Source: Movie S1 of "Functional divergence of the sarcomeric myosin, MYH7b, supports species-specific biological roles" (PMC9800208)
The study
The authors made recombinant motor domains (subfragment 1, S1) of human and python MYH7b, an ancient sarcomeric myosin, and compared their motor properties with those of human β-MyHC, the MYH7 product found in cardiac and slow skeletal muscle.

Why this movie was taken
It is the human β-MyHC S1 recording from the unloaded in vitro motility assay; companion movies show the MYH7b motors. No cells are filmed. C-terminally tagged S1, expressed in mouse C2C12 myotubes and carrying their light chains, is held on a coverslip through a PDZ link and is not itself visible. White lines are rabbit skeletal actin filaments labelled with rhodamine-phalloidin. The buffer contains 3 mM ATP and 0.5% methylcellulose, at 25 °C. Inactive myosin was removed by a spin with actin and ATP beforehand. Single panel, fluorescence microscope, 100x oil objective, 1 frame per second for 30 s, played at 7x; printed clock 0 to 30 s. Scale bar 10 µm.

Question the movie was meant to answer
How do actin filaments behave on a surface of human β-MyHC S1, and at what velocity, if any, do they slide?

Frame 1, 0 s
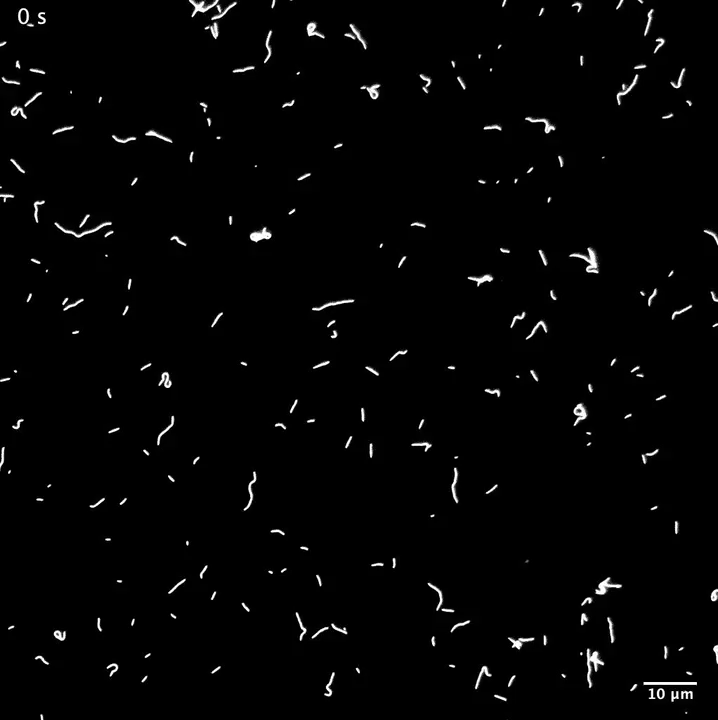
The system is actomyosin reduced to motor and track. Unseen human β-MyHC S1 heads, each with C2C12 light chains on its lever arm, are tethered to the glass through their C-terminal tags, and rhodamine-phalloidin-stabilised actin filaments lie over them. In the normal cycle, ATP detaches a head from actin, hydrolysis re-primes the lever, and rebinding with phosphate release drives the stroke; ADP release then lets the next ATP bind. Because the heads are anchored and step toward the barbed end, the filament should slide with its pointed end leading. At 3 mM, ATP is plentiful, so unloaded velocity is usually taken to reflect how long heads stay strongly bound, which in β-cardiac myosin is attributed to slow ADP release (PMC3375423); work on other myosin surfaces gives attachment rate a share too (PMC8560993). The recording tests that velocity as the reference for MYH7b.

At 0 s, well-separated filaments, mostly about 1–4 µm with some shorter and a few much longer, lie sharply focused along the surface, as expected if heads hold them there and methylcellulose limits their diffusion away. Several are hooked or looped within a micrometre or two, tighter than free actin usually bends; motors pushing against a pinned segment could cause this, but so could how filaments landed. A few clusters are probably overlapping or tangled filaments. One frame cannot show sliding or polarity.

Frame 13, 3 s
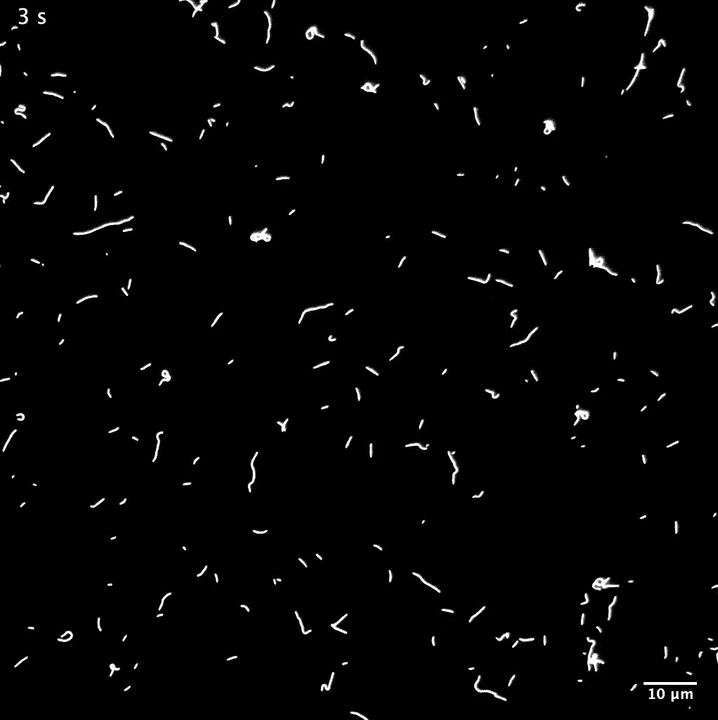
Human β-MyHC S1 is an active motor here: most filaments slide steadily. A long, V-bent filament advanced about 4–4.5 µm in 3 s, roughly 1.4 µm/s, its rear following the bend its front had laid down; the long filament near mid-field slid the opposite way at about 1.3 µm/s while its front turned. Opposed directions and path-following fit polarity-directed stepping, not flow or diffusion. With a stroke of 5–8 nm, that speed implies each head stays strongly bound for about 4–6 ms. Published ADP release from actin-bound β-S1, 92 per second at 20 °C with its measured activation energy (PMC3375423), would come to about 6 ms at 25 °C, so the two agree roughly.

Motor force also bends actin: one filament coiled into a compact knot as its rear kept feeding toward a stalled front, supporting pinning as a source of the loops. A thick filament resolved into two as a short one slid out, leaving its partner behind.

About a third of the filaments that can be followed have not moved, and they tend to be longer (median about 2.1 µm) than the movers (about 1.5 µm). ATP is shared, so they are probably held locally by residual inactive heads or sticking to the surface; a longer filament has more chances to meet such a site.

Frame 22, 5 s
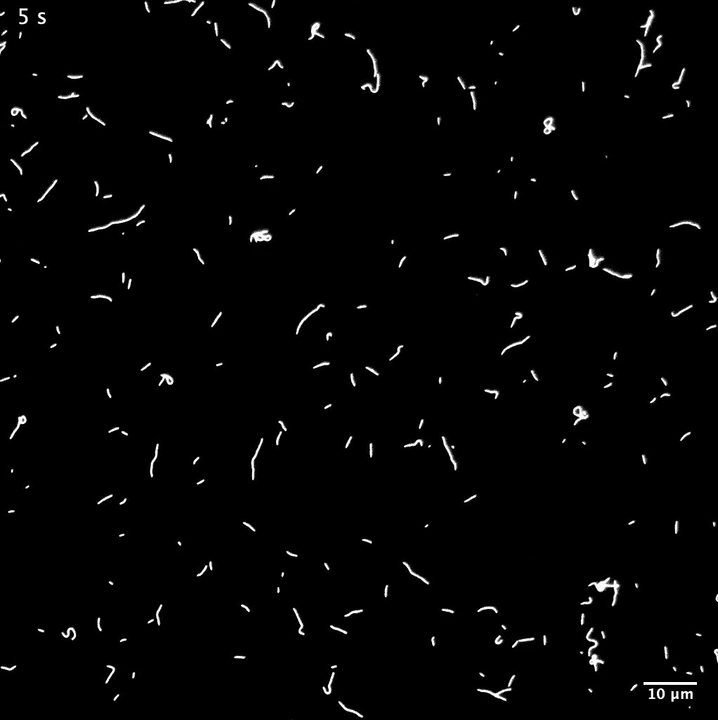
The β-MyHC S1 heads keep filaments sliding steadily, and speed is independent of length only once a filament is long enough. The long filament near the left advanced almost evenly, about 2.8 µm in 2 s (1.4 µm/s), and movers of 1.2–2.2 µm (median about 1.2 µm/s) kept up with those above 4.5 µm. Movers under 0.8 µm were slower, about 0.8 µm/s. This fits a surface where few heads reach a very short actin, so driving heads sometimes run out; beyond about 1.2 µm, more heads add little speed, as expected if strongly bound heads brake one another. The mid-field filament managed only about 1 µm/s while still turning, perhaps because of local drag.

An actin emerging from the dense cluster on the right slid fully clear of it, supporting overlap rather than permanent bundling. The arms of one V-shaped actin parted, one sliding away while the other stayed put. They had been separate filaments at 0 s that slid into contact, so this is a meeting of a moving and a held filament, not breakage.

Tight coils changed shape without travelling, so heads probably still drive actin that is locally trapped. Other filaments, including one about 4 µm long, remain stationary.

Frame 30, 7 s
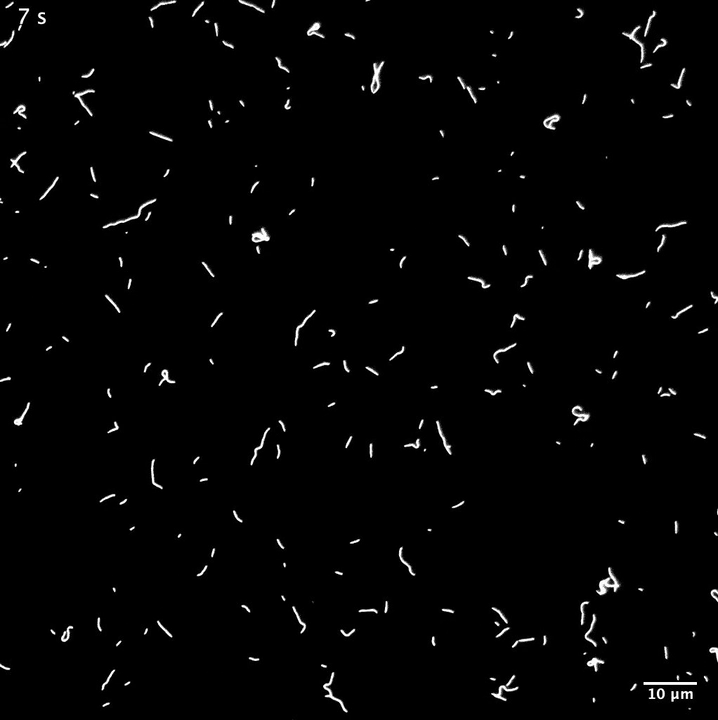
Β-MyHC S1 heads keep driving at their earlier pace, and the main variation now is in path, not speed. Several filaments advanced about 2.5–3 µm in 2 s in different directions, so 1.3–1.5 µm/s still holds for free ones; the mid-field filament remained slower, near 1 µm/s.

Heads probably steer actin because each leading tip is free to bend thermally until the next randomly placed head captures it; the trailing length then follows. One filament turned its front sharply while its rear kept sliding along the old line. The long left filament's front swung aside and then back, laying down a kink that the rest of the filament can follow while its rear advances at full speed.

Near the top, a straight filament slid down onto the small trapped coil while the coil opened and its free part ran up alongside, so the narrow loop seen now is two actins overlapping, driven in opposite directions. The speck beside it was already lying there as a separate tiny actin in the first second and has simply been uncovered. At the far left, a straight filament likewise ran onto a small trapped hook, and its front now emerges beyond it. Other coils only changed shape, and the stationary filaments stayed put.

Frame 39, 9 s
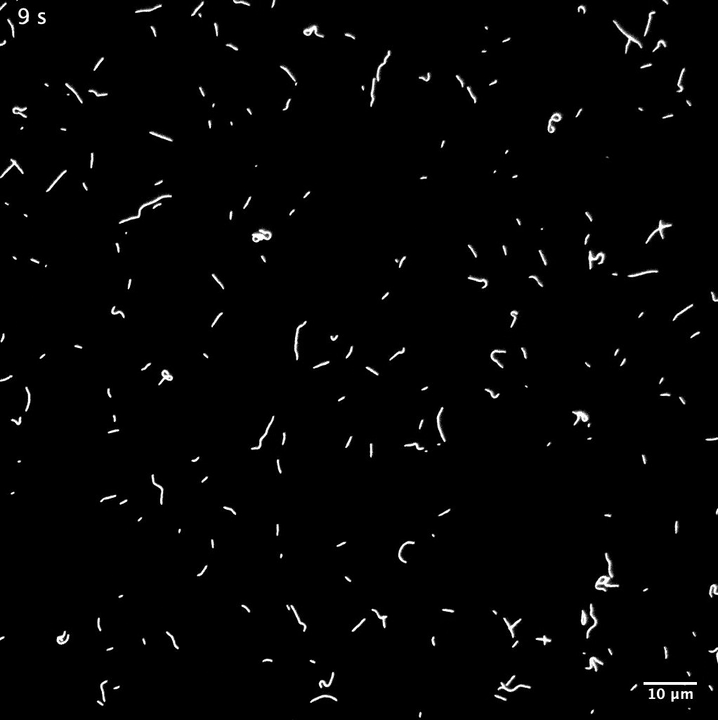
The β-MyHC S1 heads are sorting overlapping actins by polarity while transport continues at about 1.3–1.5 µm/s. The long left filament advanced roughly 3 µm in 2 s, and its kink stayed nearly fixed on the surface while actin passed through it, as expected if each segment follows the path its front took. The mid-field filament recovered to about 1.4 µm/s, so its earlier slowness was probably local drag.

Where a front stalls, the rear heads keep pushing: one straight filament of about 4 µm crumpled into a small S, as expected when motors compress a pinned filament.

Several composite shapes also came apart, each into filaments that had been separate before they touched. The far-left straight filament slid clear of the trapped hook and left it behind. Near the bottom, a zigzag parted as a filament that had come in from the edge of the field slid off a hooked, held one. The narrow loop near the top lengthened at both ends as its two actins passed each other. Contact, not severing, therefore explains these splits, and the moving partner kept going each time. Immobile filaments persist.

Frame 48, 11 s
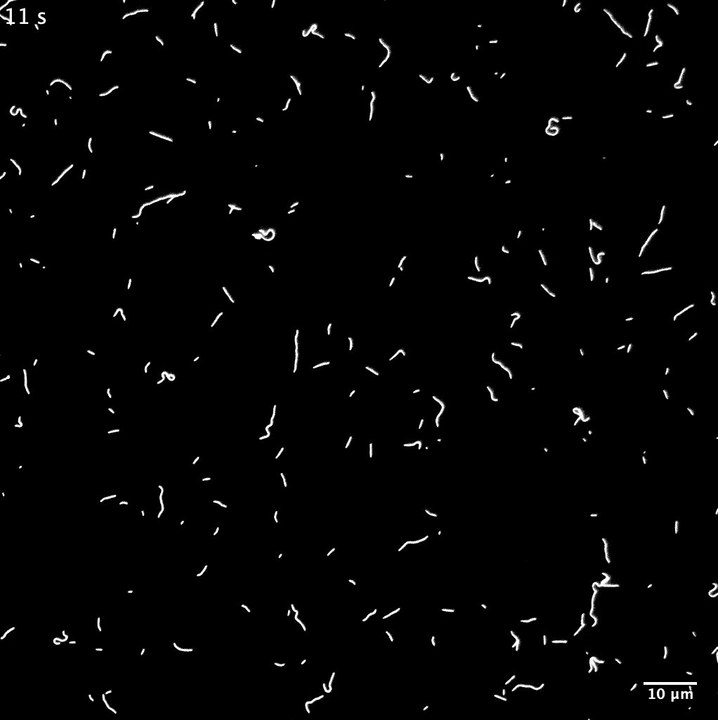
The β-MyHC S1 heads are resolving several tangles by driving each filament along its own polarity, still at about 1.3–1.5 µm/s for free ones: the long left and mid-field filaments each advanced roughly 2.7 µm in 2 s. The clearest case is the narrow loop near the top, which parted into the two actins that formed it, sliding in opposite directions with neither visibly slowed. Because they arrived separately, this is antiparallel passing, not a hairpin breaking at its bend. The one leaving upward had been trapped as a small coil at the start, so trapping can end.

A crossed pair near the lower right also came apart, with one filament sliding off while the other stayed put, so contact with actin does not necessarily stop transport.

Curvature is reversible: two C-shaped filaments straightened as their fronts advanced and their rears were drawn through the bend, and the crumpled S opened without travelling. Heads therefore probably buckle actin only while its front is held. Some coils and stationary filaments remain trapped.

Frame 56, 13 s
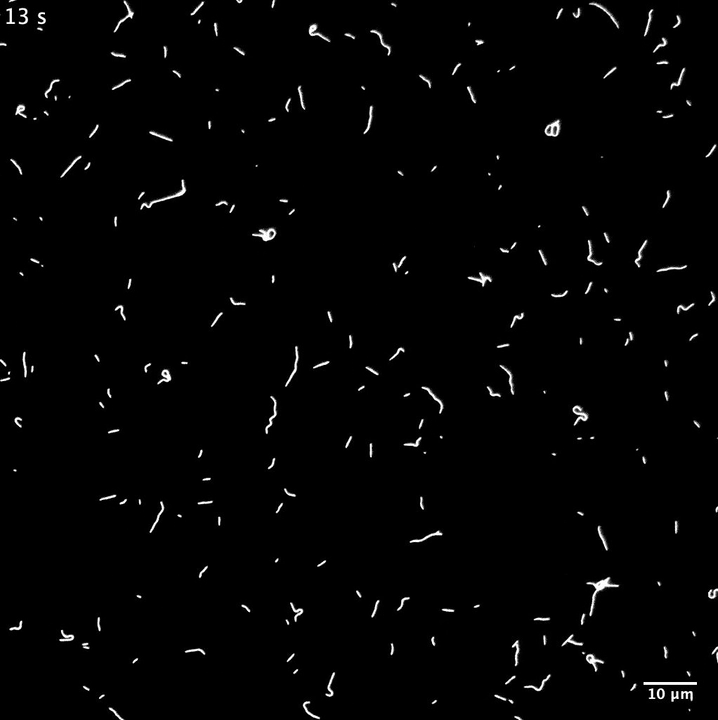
The β-MyHC S1 heads are now building tangles as well as resolving them, because each filament moves by its own polarity whether or not its path is clear. The long left filament shows this best: where it lay alongside a short actin its front stalled and curled for about a second, then turned through nearly a right angle, while its rear kept coming and folded into a small wave. At the dense lower-right cluster, a long filament kept feeding in from below, its rear shortening by about 2 µm as the knot thickened; its front is hidden in the knot and may be held or crossing it. A short actin also slid onto the compact coil at upper right, leaving a figure-eight, whereas a crossed pair farther down that side separated.

Free actin keeps its pace: the long mid-field filament advanced about 3 µm in 2 s (1.5 µm/s), and one under 2 µm long covered about 2.7 µm while turning. Two filaments on the right that had just passed over each other slid apart; one travelled about 3 µm, while the other kinked, probably because its front met drag.

Several straight filaments remain fixed among moving neighbours, so persistent local attachment still explains them better than motor failure across the surface.

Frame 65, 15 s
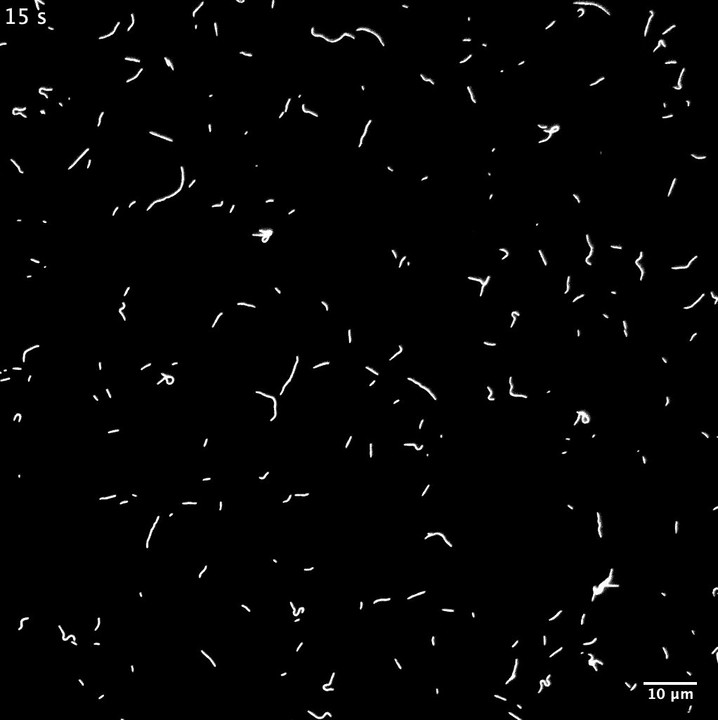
The β-MyHC S1 heads have probably driven the incoming actin through the dense lower-right cluster. Its rear was drawn nearly up to the knot while a new arm emerged on the far side, along the same general direction, so its front was delayed at most, unless the arm belongs to another filament.

Stored bends are also being released. The hooked filament at the top, trapped since the start with one end fixed, let go at that end and uncurled into a wavy line as it ran forward. It nearly meets another that slid toward it, which is proximity rather than evidence of joining. Its release shows that such holding is reversible and fits rear heads curling actin behind a pinned front. The figure-eight coil also opened: a short actin came out of its far side, probably the one that had slid on, and the coil now shows free ends. The opposite occurred near the bottom right, where a kinked filament collapsed into a small knot, again as expected if its rear heads push against a held front.

Free actin keeps its pace: the long left filament's front and two mid-field filaments advanced about 2.5–3 µm in 2 s, although another long filament managed only about 1 µm/s, probably through local drag. Several straight filaments still do not move.

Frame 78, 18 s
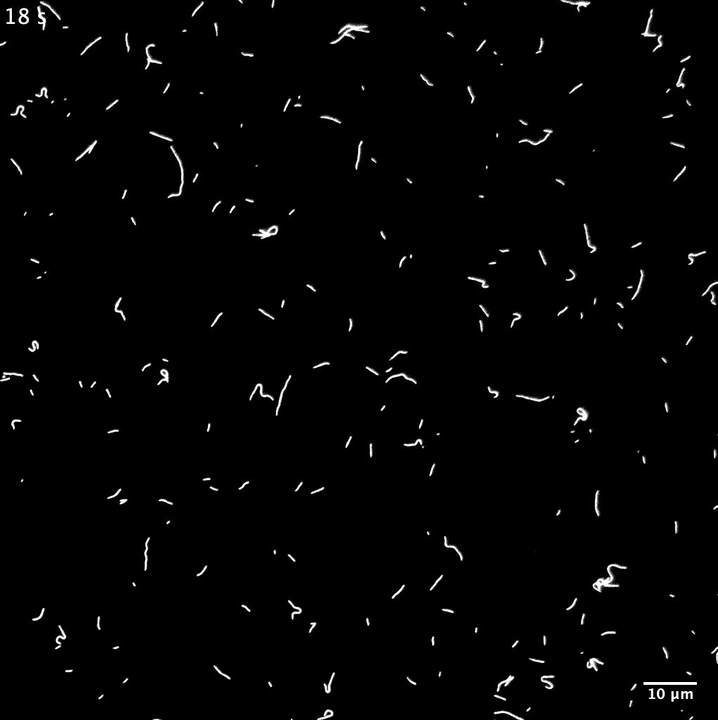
The β-MyHC S1 heads keep a steady gait, and what differs between filaments is whether the front runs free. The long left filament advanced about 4.5 µm in 3 s (1.5 µm/s), and an L-shaped actin straightened at a similar pace as its rear was drawn round the corner.

Where a front lags, rear heads buckle the actin. One mid-field filament folded into an M as its rear moved up, and a hooked one at far left curled tightly. Lower down, another filament slid off a tiny actin that it had run onto a few seconds earlier, leaving it behind as a speck, then crumpled when its front slowed and partly opened as that front moved again, so holding can last only about a second.

The figure-eight unwound into a wavy filament and a separate short piece, and the Y-shaped pair came apart. The two filaments nearing each other at the top now overlap side by side, so meeting end to end did not stop them. Several straight filaments remain fixed.

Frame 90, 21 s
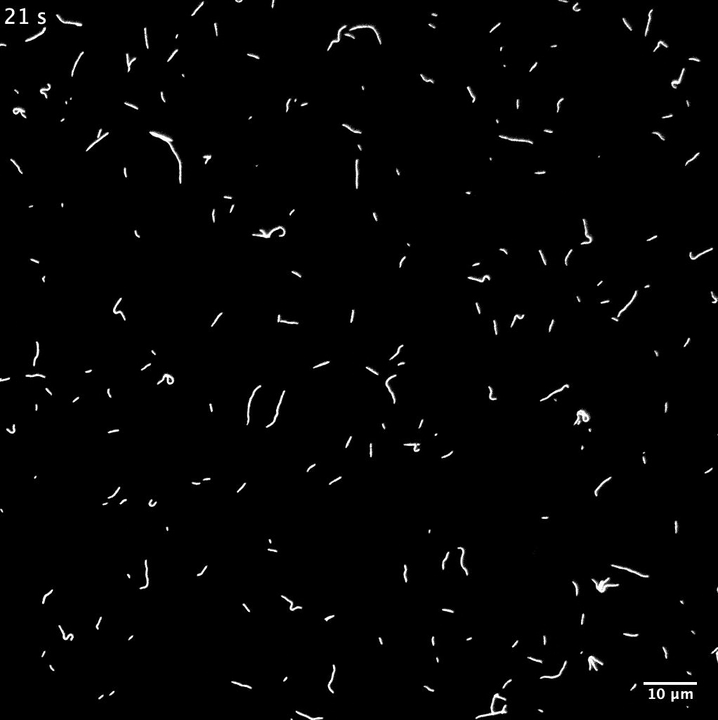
The β-MyHC S1 heads are mostly unpacking stored bends in this interval, at the pace of free sliding. The M-folded mid-field filament opened into a gentle curve as its front ran forward about 4.5 µm in 3 s (1.5 µm/s). Its front was therefore only temporarily held, and the motors pulled the slack straight once it was free. The coil at far left and the S near the bottom opened too.

The arm emerging from the lower-right cluster has now slid clear as a straight filament about 7 µm long, also at roughly 1.5 µm/s. This supports passage through the knot, though the arm could still be another filament.

The pair overlapping at the top slid largely past each other, and the long left filament ran its front alongside a fixed one without slowing, so actin contact alone is not what stalls transport. The neighbour of the former M managed only about 1 µm/s, probably through local drag. Several straight filaments remain fixed, and the compact right-hand coil only changed shape.

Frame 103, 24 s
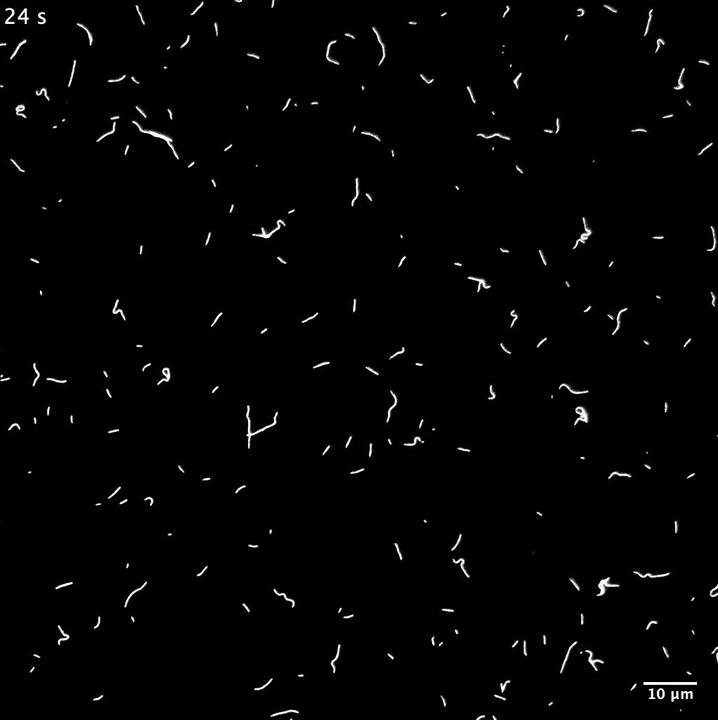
The β-MyHC S1 heads are mainly sorting touching actins by polarity, and speed is unchanged. The two long mid-field filaments both slid about 4–4.5 µm in 3 s (1.4–1.5 µm/s). The formerly slower one has therefore recovered, supporting temporary drag. Its front turned into the side of its neighbour, yet both kept sliding, since heads beneath each can pull independently.

An L-shaped actin and a small V above it each came apart into two pieces that travelled in opposite directions. All four pieces were separate filaments at 18 s that slid together by 21 s, so these are brief encounters of opposed polarity, not breaks at a bend. The pair at the top has fully separated, and the box-like tangle near the bottom has largely dispersed.

The long left filament ran over the fixed one, its rear advancing about 4.5 µm while its front became wavy, probably from slight drag. Several straight filaments and tight coils still do not travel, consistent with persistent local attachment.

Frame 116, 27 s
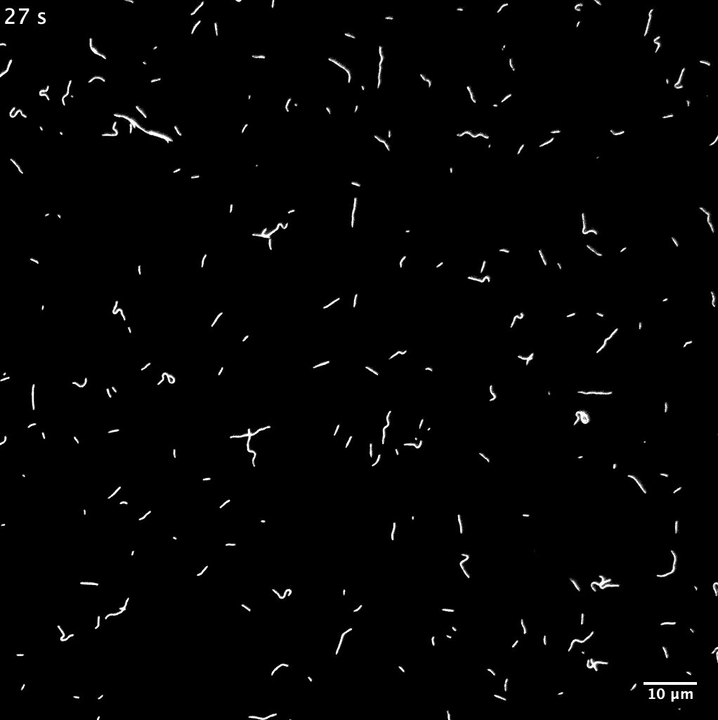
The β-MyHC S1 heads drive actins across one another with little loss of speed, so crossing is a passing event for free filaments. The mid-field filament whose front had turned into its neighbour ran about 3.5 µm beyond it, while the neighbour's rear advanced roughly 4.5 µm and its leading part became wavy, probably from slight drag. One filament presumably lifts over the other there, while heads along the rest of each keep pulling. Two short actins also slid toward each other and now overlap as a cross.

Tangles still sort by polarity: at the right-hand knot, a filament that had run onto a held, hooked one slid off again, leaving the hooked one behind as an L. The wavy filament above the compact coil straightened as its front advanced about 4.5 µm (1.5 µm/s), and another turned its front through roughly a right angle while its rear followed. The long left filament was somewhat slower, near 1.2 µm/s, while still overlapping the fixed one.

This late, unchanged free sliding argues against ATP depletion. Several straight filaments remain fixed, and tight coils only change shape.

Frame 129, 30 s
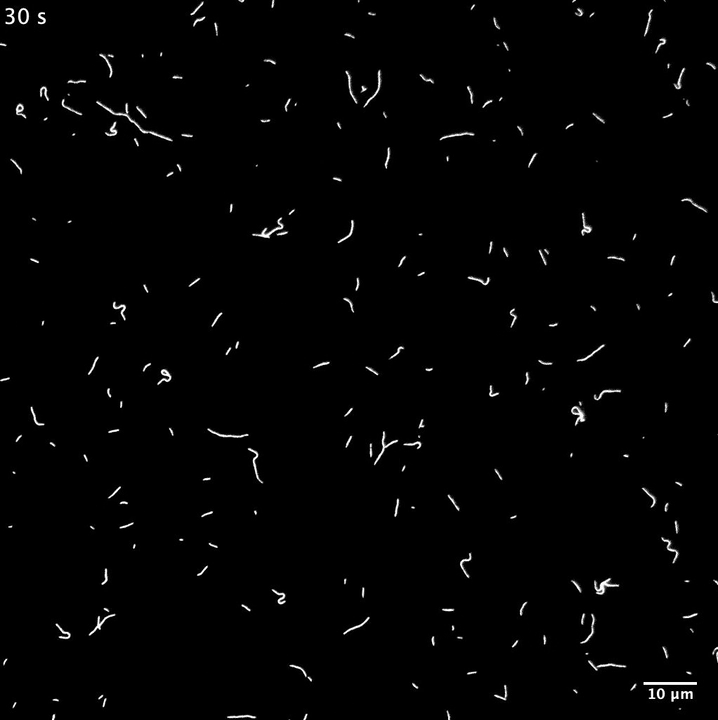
The β-MyHC S1 heads end the recording at the same unloaded gait. Movers longer than about 1.2 µm have a median near 1.3 µm/s in this last interval, as in the first, and the freest reach 1.4–1.5 µm/s, while the shortest, under 0.8 µm, still manage only about 0.7 µm/s. The crossings from the last interval resolved: the two mid-field filaments parted, each going its own way at close to full speed, and the short crossed pair separated within about 2 s. The long left filament's leading end pushed about 4 µm beyond the fixed one, so its slowing was temporary drag.

Buckling still occurs where a front lags. The straight filament above the compact coil kinked as its rear gained on its front, and a curved one at lower right crumpled into a zigzag. Meanwhile the coil below it opened into a straight arm that slid out, leaving a short held actin behind.

About a third of the filaments still do not travel, the same share as at the start, probably through local attachment. The sustained speed supports an active human β-MyHC reference for MYH7b.

